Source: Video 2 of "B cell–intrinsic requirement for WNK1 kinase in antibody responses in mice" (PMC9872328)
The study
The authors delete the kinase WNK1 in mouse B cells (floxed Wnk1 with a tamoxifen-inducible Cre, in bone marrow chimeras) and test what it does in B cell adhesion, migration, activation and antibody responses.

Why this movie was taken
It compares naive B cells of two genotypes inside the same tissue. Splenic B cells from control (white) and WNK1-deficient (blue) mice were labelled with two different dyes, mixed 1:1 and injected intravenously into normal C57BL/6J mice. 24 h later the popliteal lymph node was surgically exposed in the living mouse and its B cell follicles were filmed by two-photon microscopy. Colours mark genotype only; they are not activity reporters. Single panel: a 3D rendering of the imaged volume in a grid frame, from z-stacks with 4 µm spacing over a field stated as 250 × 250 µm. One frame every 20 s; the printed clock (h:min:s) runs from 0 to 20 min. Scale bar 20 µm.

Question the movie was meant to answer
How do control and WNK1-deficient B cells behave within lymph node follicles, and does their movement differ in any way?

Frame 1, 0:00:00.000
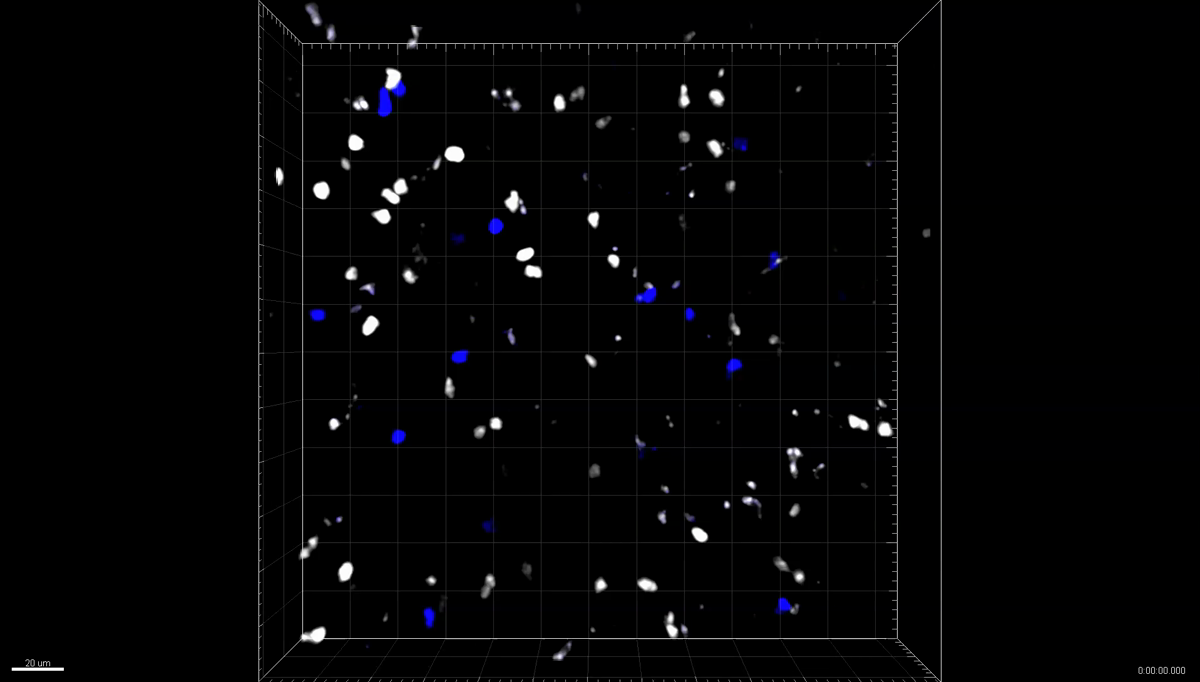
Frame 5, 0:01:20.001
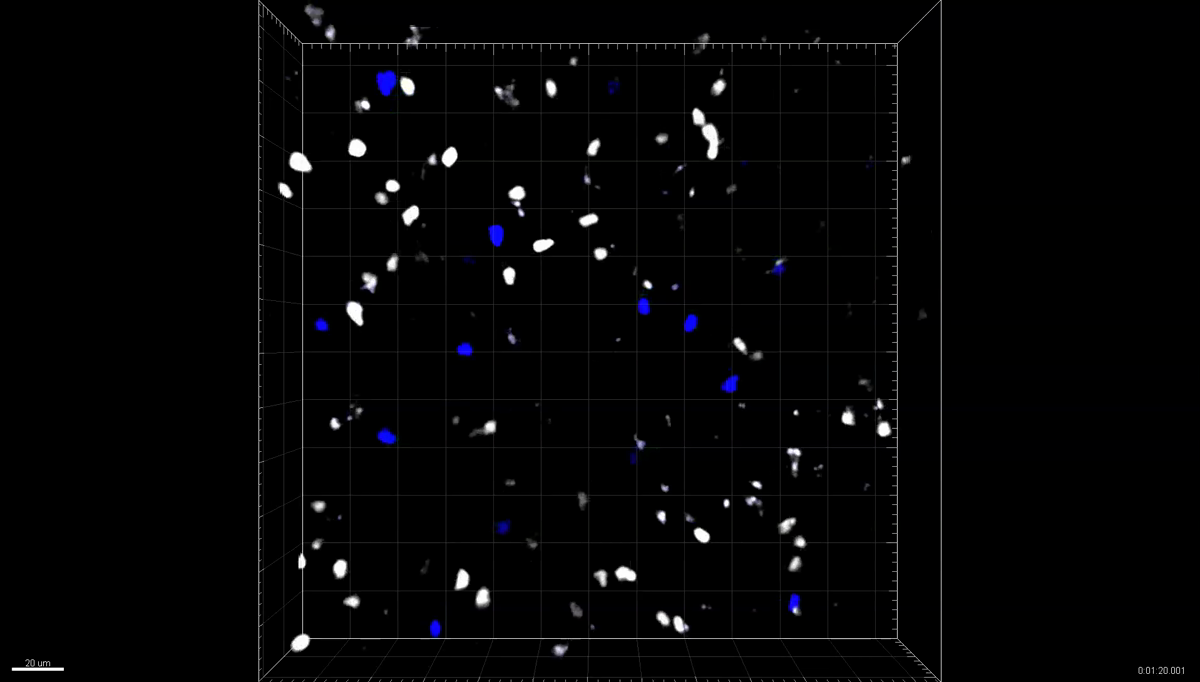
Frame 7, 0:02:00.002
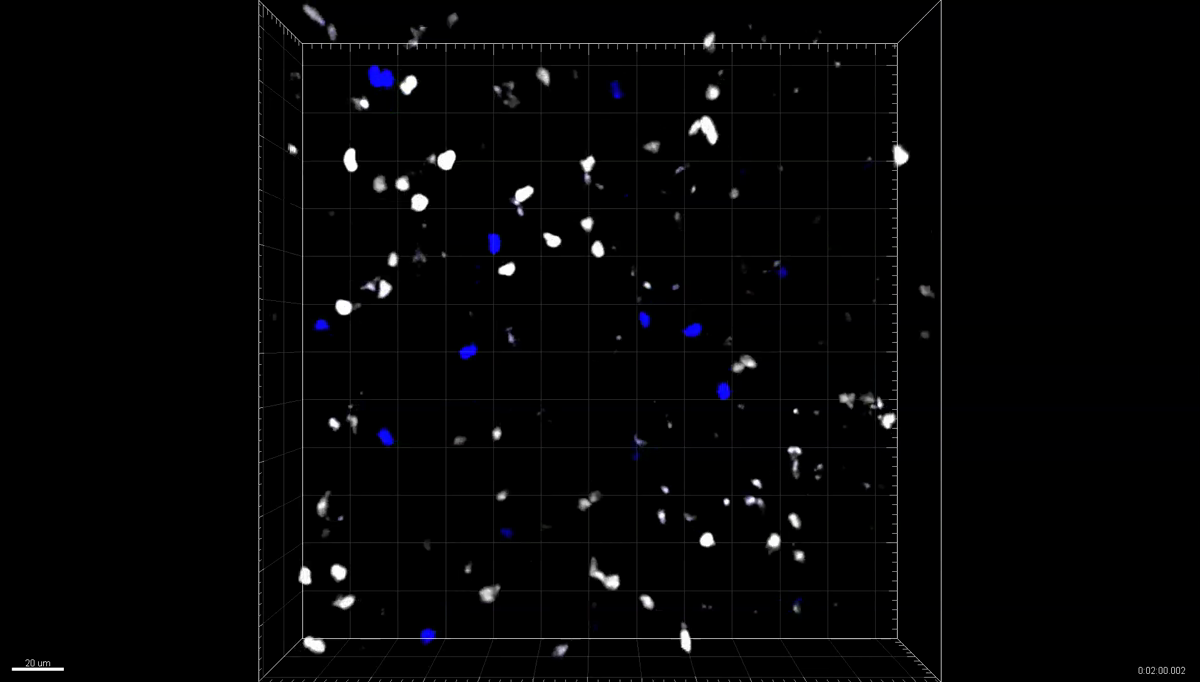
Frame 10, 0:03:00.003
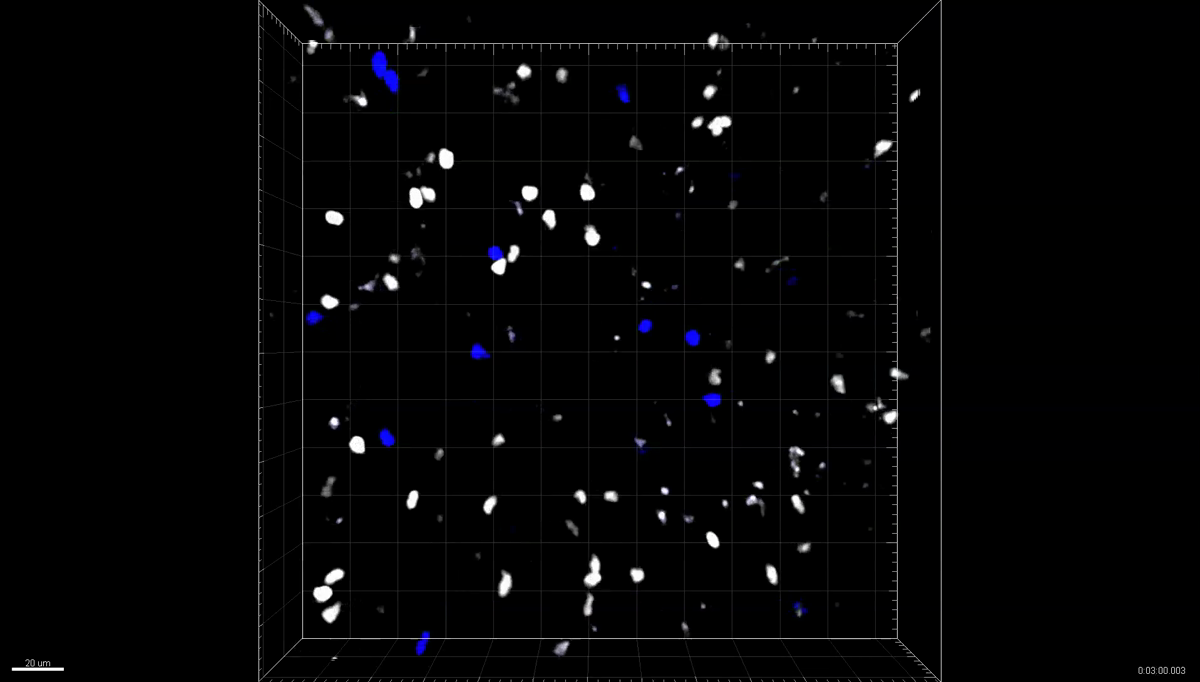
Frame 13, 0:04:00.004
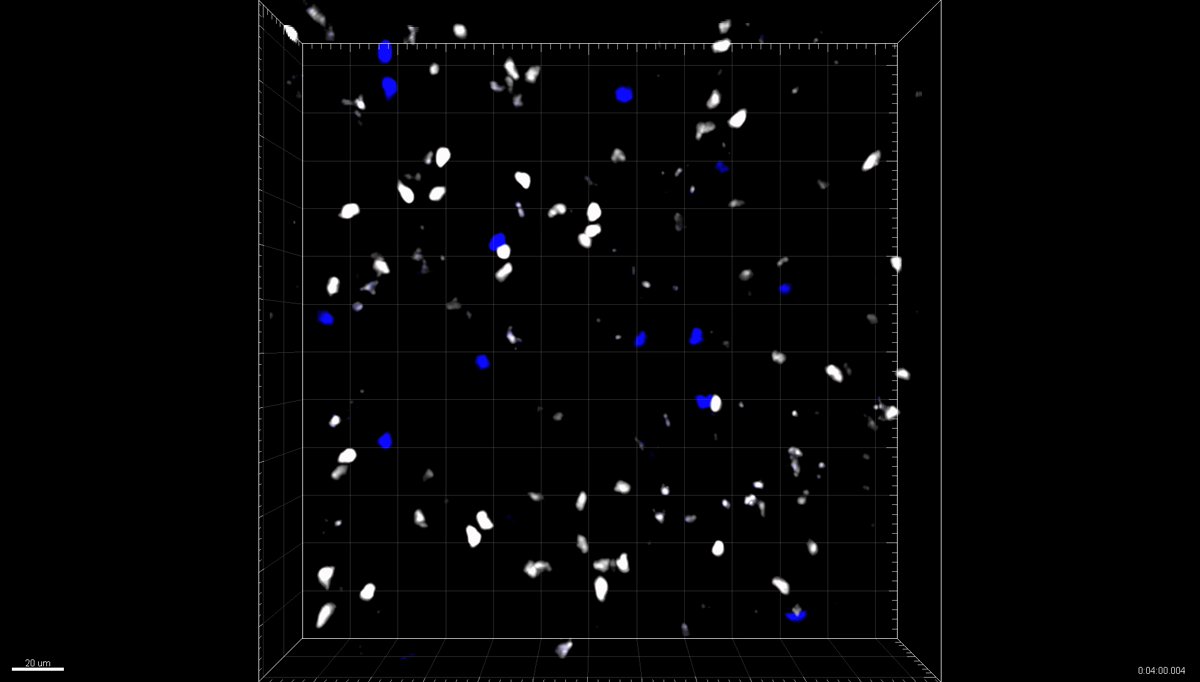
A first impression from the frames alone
WNK1-deficient B cells lose speed but keep turning and pausing like controls. In the notes, WNK1-deficient cells crawl at about 4.2 µm/min in projection against about 6.0 for controls. Successive 20 s turns are nearly equal (about 26° and 27°), 2 min straightness is alike, and mean squared displacement over a minute is about half. A 30% speed loss alone, squared, predicts roughly half, so no separate change in persistence is needed. Inference: WNK1 sets the rate of forward protrusion more than polarity or steering. In WNK1-deficient T cells, blocking integrins did not restore speed, which weakens sticking as the cause. Depth motion is missing and mutant tracks are few.

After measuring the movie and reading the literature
B cells lacking WNK1 crawl slower, similar paths
In this movie all 24 tracked WNK1-deficient B cells crawl slower than the typical control cell (about 30% on average), and that slowing alone accounts for their extra 'stopped' time, while whether they also turn more, as the source paper reports from far more 3D tracks, cannot be settled here.

The mechanistic part of this finding could not be tested: there are no 3D tracks, no integrin block, no actin image, no dye swap and one field. The source paper's 3D statistics also go against its claim that turning and pausing are unchanged.

What is seen is slowing. B cells lacking WNK1 crawl at 4.27 µm/min in projection against 6.11 for controls in the same follicle, and 24 of 24 mutant tracks lie below the control median. Static spots and drift are too small to explain it, and both halves of the movie agree. The paper reports this.

Mean squared displacement in mutants is 0.45-0.48 of control from 20 s to 10 min, close to the 0.49 expected from speed alone, though few tracks support the longest lags. The ratio of persistence times is 1.21 with an interval of 0.63-2.42, so a large loss of persistence is excluded and a 20-30% loss is not.

Mutants do not pause like controls on the usual measure: 51% against 30% of time under 4 µm/min. Yet control tracks shrunk by 0.70, with nothing else added, match them (difference -1.0 points, interval -10.0 to 8.3). In this movie the extra arrest is what slower walking gives against a fixed cut.

Turning is less clear. The quoted 26-27° are not in raw tracks; I find 54.5° against 48.2° over 20 s, a gap whose interval includes zero. Localisation noise on shorter steps can produce it, but only at about 0.19 µm of added noise; with less, part of the gap stays. Six of 24 mutant tracks turn more than nine tenths of controls, and six are less straight than nine tenths, more than chance would give. At matched speed, however, mutants turn less than controls, though cells moving in depth confound that.

The paper's displacement curves also keep a near-constant ratio of about 0.6, and its motility coefficients differ by roughly the square of its speeds. Its meandering and arrest shifts are larger than my illustrative noise test gives, so a modest true defect may exist.

The proposed cause, protrusion rate rather than polarity or sticking, comes from T cells, where WNK1 loss also removes polarity. Lower CXCR5 and higher integrin binding remain open causes.

Overall this is a useful re-reading of a reported phenotype, limited to 24 mutant and 75 control tracks.

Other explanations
1. Real steering and arrest defect, as the paper states. For: Fig. 3 I-K, p<0.0001, 5,441 mutant and 16,196 control tracks; here 6 of 24 mutant tracks exceed the control 90th percentile for turning and 6 of 24 fall below the 10th for straightness; in an illustrative 3D noise test that borrows depth motion from other tracks, speed loss gave arrest of only about 32-42% and meandering 0.48-0.50 at the two lower depth-noise levels, against published 52% and 0.46. Against: the arrest gap here vanishes on rescaling, and the published turn shift, about 53° to 60° by read-off, is a size that noise on shorter steps can give. About 40%, in addition to speed loss.

2. Ordinary speed-turn coupling, mutants resembling slow controls (PMC7237209). For: controls show it (Spearman 0.55). Against: at matched speed mutants turn less, by 10.7° at 40 s (CI 2.2-17.5) and 7.5° at 20 s (CI 1.2-13.7). Weak, because slow-looking controls include cells moving in depth. About 20%.

3. Hyperadhesion. For: more ICAM-1 binding (Fig. 2A) and VCAM-1 binding, CD11a up (Fig. S2 F,G). Against: in T cells integrin blockade lowered speed further. Untested in B cells. About 15% as main cause.

4. Weaker chemokine sensing: surface CXCR5 is down by roughly a quarter (Fig. S2G, read by eye). Untested. About 15% as a contributor.

5. Dye or tissue position. Genotype and dye are confounded within one movie; dyes alter T cell speed and angles (PMC4431811); the Methods text read does not state a swap for this imaging. 33 control tracks within 25 µm of a mutant's mean position move at 6.35 µm/min, against position. About 10% for speed.

6. Drift or tracking error as the cause of the speed difference: under 5%.

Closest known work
Nearest: PMC9872328 (source, opened): same experiment and speed loss; it states separate turning, straightness and arrest defects. Left as new: that rescaling by speed removes the arrest gap in Video 2, and that the paper's own displacement curves nearly scale with speed. This is a re-analysis, not a new phenotype.

PMC10700356 (opened in passages): WNK1-deficient T cells are slower, with slower actin flow and lost polarity; integrin blockade did not restore speed (citing a 2016 study I did not open). The protrusion idea is already there.

PMC13760500 (review, opened in passages): repeats this and says WNK1 performs similar roles in B cells.

PMC7237209 (opened in passages): speed and turning are coupled, and a drug or Myo1g loss keeps the coupling. Different cells and perturbations.

PMC10672806 (opened in passages): coupling is not universal; sampling can create it (citing Ganusov 2023, searched for, not found).

PMC4431811 (opened in passages): dyes can create false turning differences.

I found no paper in the nine searches that rescales WNK1-deficient lymphocyte tracks by speed.

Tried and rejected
- Reader's 26°/27° turns: not in raw tracks; smoothing gives 27.2°/24.6°.
- Drift or static debris as the cause of slow speed: rejected.
- Detection size and tissue position: speed gap unchanged.
- Mutants more intermittent: within-track CV of 1-min displacement 0.45 vs 0.43, not seen.
- My first statement that noise explains the turn gap: weakened. The match needs about 0.19 µm of added noise; at 0.10 µm or none, 4.6° or 6.4° remain, though with CIs including zero.
- Lower turning at matched speed as proof of decoupling: not accepted, depth motion is missing.
- Synthetic 3D test: illustrative only, and it under-predicts published arrest.
- Videos 3 and 4 as replicates: one or two mutant cells.

